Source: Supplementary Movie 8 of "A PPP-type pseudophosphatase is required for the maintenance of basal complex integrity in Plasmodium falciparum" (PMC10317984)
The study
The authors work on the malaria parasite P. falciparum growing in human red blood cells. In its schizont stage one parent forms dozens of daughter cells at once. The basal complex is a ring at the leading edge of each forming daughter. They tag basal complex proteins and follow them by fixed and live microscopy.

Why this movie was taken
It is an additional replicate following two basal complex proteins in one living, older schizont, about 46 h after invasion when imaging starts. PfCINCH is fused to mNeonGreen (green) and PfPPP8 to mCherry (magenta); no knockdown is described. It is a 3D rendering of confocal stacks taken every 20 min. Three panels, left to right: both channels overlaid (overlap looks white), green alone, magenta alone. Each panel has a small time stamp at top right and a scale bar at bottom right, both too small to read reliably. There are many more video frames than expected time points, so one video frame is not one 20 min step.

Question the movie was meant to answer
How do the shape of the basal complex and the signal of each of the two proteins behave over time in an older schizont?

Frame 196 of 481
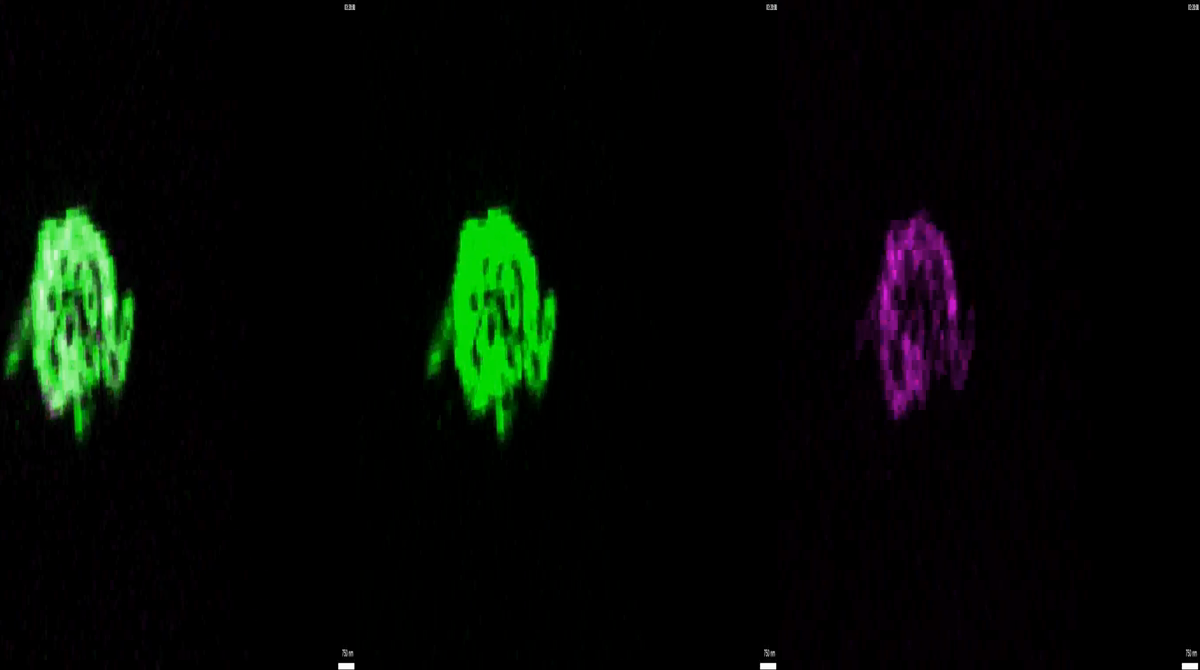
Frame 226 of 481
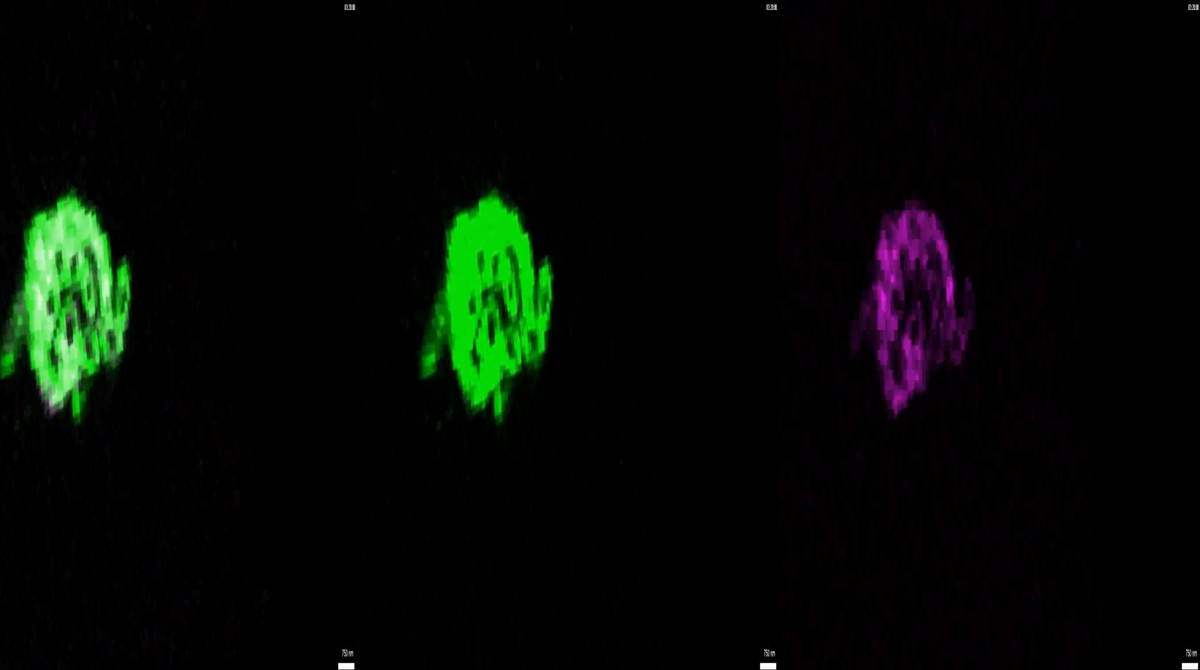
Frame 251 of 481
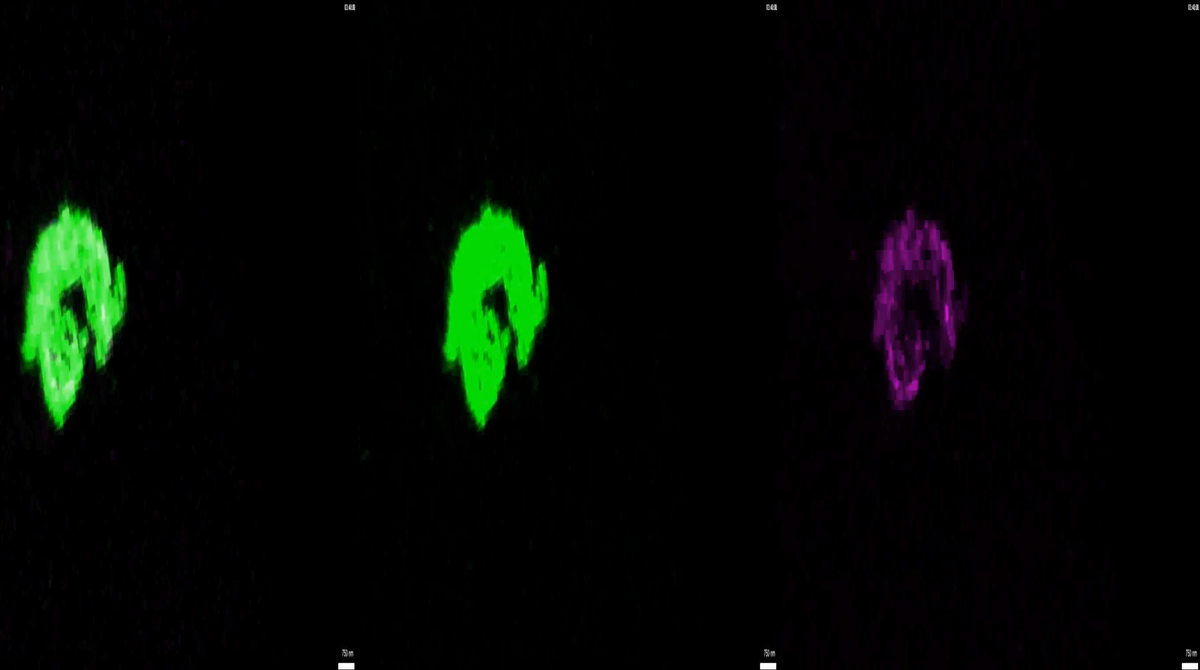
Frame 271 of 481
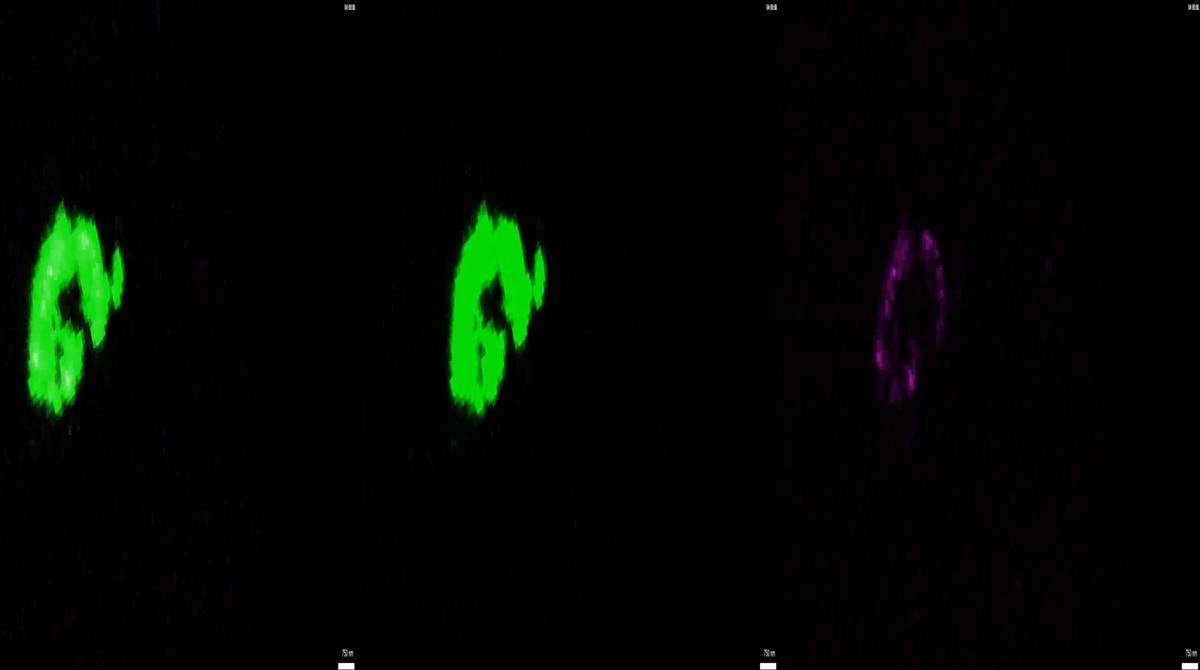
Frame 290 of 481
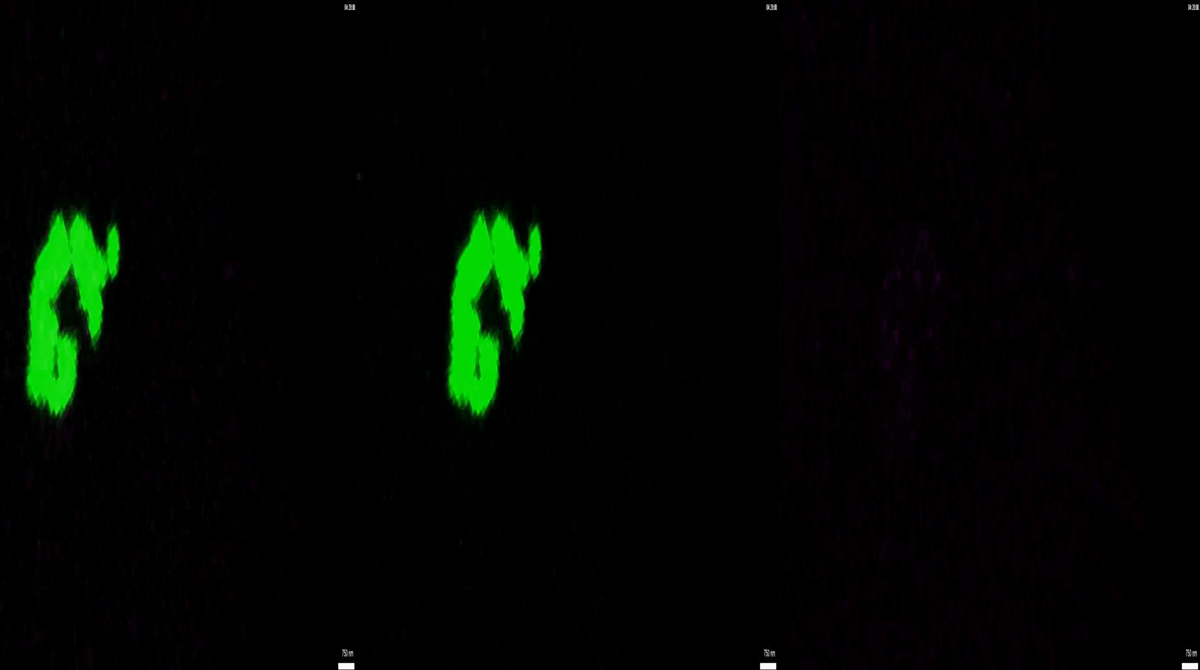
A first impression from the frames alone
PfPPP8 leaves with steepening kinetics while PfCINCH stays, about two hours before the daughters scatter. Seen: PfPPP8 still outlines loops at frames 193 to 226, dims at 234 to 251, is broken arcs at 261 to 271 and nearly gone at 275 to 290, while PfCINCH stays at the display ceiling. The notes record a larger fractional loss at each step, after a plateau between 2 h 20 min and 3 h. Inference: bleaching at constant exposure should remove a similar fraction each time, so an accelerating loss suggests a triggered release or degradation with positive feedback or cooperativity. The basal complex would then be remodelled in stages, with PfPPP8 removal marking a point more than two hours before scattering.

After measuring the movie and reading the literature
PfPPP8 leaves the contracting rings before egress
As the rings that pinch off new malaria parasites tighten, one ring protein (PfPPP8) fades from all of them within about an hour in 3 of the 4 dividing cells I could measure (slowly in the fourth) while its partner PfCINCH stays; the paper already reports and plots this, and self-accelerating loss is not demonstrated.

What this movie cannot test comes first: it has no inhibitor, no raw intensities and one stack every 20 min, so why PfPPP8 leaves, and whether the loss feeds on itself, stay open.

What is seen is sound. As the contractile rings of a dividing malaria schizont close, PfPPP8 disappears and PfCINCH remains. By stack, PfPPP8 goes 71, 59, 49, 21, 4, 2 between 3:00 and 4:40. A display cut-off can exaggerate the end of such a curve, but cannot make absolute drops grow, and they do: 12, 10, 28, then 17 and 2. PfCINCH's display is saturated, so only its persistence can be read.

The loss occurs in 4 of 4 contracting schizonts. It is abrupt and nearly complete in 3 of 4: this one and Movies 10 and 11, where PfPPP8 carries the other fluorophore. Movie 7 speaks against a universal switch: it halves, pauses, then fades slowly. Brightness falls nearly evenly round the array in all four during the main drop, with more spread near the floor; single rings were not resolved. Bleaching may account for the slow early decline, about 9% per stack, but not for the swapped-colour repeats, or for Movie 9, which keeps PfPPP8 through 8:40 of imaging while still contracting.

The stronger reading is not established. A loss that starts and then runs at constant rate fits better or about equally in most data sets; a logistic curve fits better for this movie's summed signal and for Movie 10. With two or three samples across the fall, the models cannot be separated. Nor is a lead of more than two hours general: signal is gone about 1 h before scattering in Movie 10, 1:40-2:00 in Movie 11 and 2:00-2:20 here.

The paper already has the result. It states that PfPPP8 leaves during contraction and is degraded before egress, supports this by immunoblot and argues against bleaching. Supplementary Figs 11 and 12 plot the flat phase and the fall in individual schizonts. Its text calls the decline steady and fits a line, which many of those curves do not follow. The later paper from the group describes a different, uneven removal of PfMyoJ and PfSLACR, and Toxoplasma BCC4 also disappears as daughters emerge.

What remains is small: the non-linear shape and the variable gap to egress. Raw totals every few minutes, aligned to ring diameter and egress, would settle whether one switch acts on all daughters.

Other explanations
1. Bleaching alone, 3%. It may explain the slow early decline here. Against: swapped fluorophores repeat the loss, the younger schizont beside Movie 7's gains PfPPP8, Movie 9 keeps signal over 8:40. For: it is not excluded as part of Movie 7's slow tail.
2. Display black level exaggerating the last steps, about 60% as a contributor. It cannot make absolute drops grow, so it does not explain the whole curve; a single exponential with offset fails in Movies 8, 10 and 11 (rms 5.6, 26, 9.7).
3. Accelerating (cooperative or feedback) loss after onset, about 15%. Results are split. Onset plus constant rate is better for the Movie 8 mean (1.2 v 2.3), Fig. 12e (0.5 v 2.0) and Movie 7 (3.6 v 4.6), and about equal for Movie 11 (0.77 v 0.82) and Fig. 12a (0.29 v 0.33). Logistic is better for the Movie 8 sum (2.3 v 3.6) and the Movie 10 mean (0.7 v 1.8, the onset fit needing an offset at its upper bound). The onset model has one more parameter and there are 5-11 points, so neither is established.
4. Ring-by-ring all-or-none loss, about 10%. Sector CV stays low during the main drop in 4 of 4, but sectors contain several overlapping rings, so single-ring behaviour is untested.
5. Ring crowding. It distorts the curve but cannot make the signal vanish.
6. Acid quenching or dispersal into cytoplasm, about 5%. No diffuse rise at gain 4, but dilute signal could fall below the black level; the blot is the main evidence against.

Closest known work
Nearest: PMC10317984 (opened; the source). Same proteins, same movie, same conclusion that PfPPP8 leaves while PfCINCH stays and is gone before egress, with individual plots. Left as new: only the remarks that the loss is non-linear in 3 of 4 filmed schizonts and that the gap to scattering varies; both can be read from its own plots and movies.
PMC11175456 (opened at keyword passages; 2024): PfMyoJ and PfSLACR leave unevenly, after contraction, to the probable residual body and are retained, not degraded. Same: staged removal with PfCINCH kept. Differs: PfPPP8 leaves during contraction and near-uniformly.
PMC9360017 (opened at keyword passages; Toxoplasma): BCC3 and BCC4 disappear from the basal complex as daughters emerge; no rate measured.
PMC7332102 (opened at keyword passages): ubiquitin activation is needed for schizont maturation; a possible route only.
PMC6522492 and PMC8653832: seen in search only, not opened.

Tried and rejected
Single exponential with black-level clipping: fails in Movies 8, 10, 11. A fixed lead of more than two hours over scattering: rejected, about 1 h in Movie 10. Ring-by-ring loss: not seen at sector level. PfCINCH as a quantitative reference: rejected for saturation. First sector test of Movie 10 was discarded: the panel offset hit its search limit (420 px); the repeat found 443 px with correlation 0.97, and the misaligned run had given CV 0.23-0.48. Movie 11's absolute stack times are uncertain because mid-movie spacing is irregular; only late intervals are used. Not possible here: raw intensities, inhibitors, sparser imaging, finer time steps.

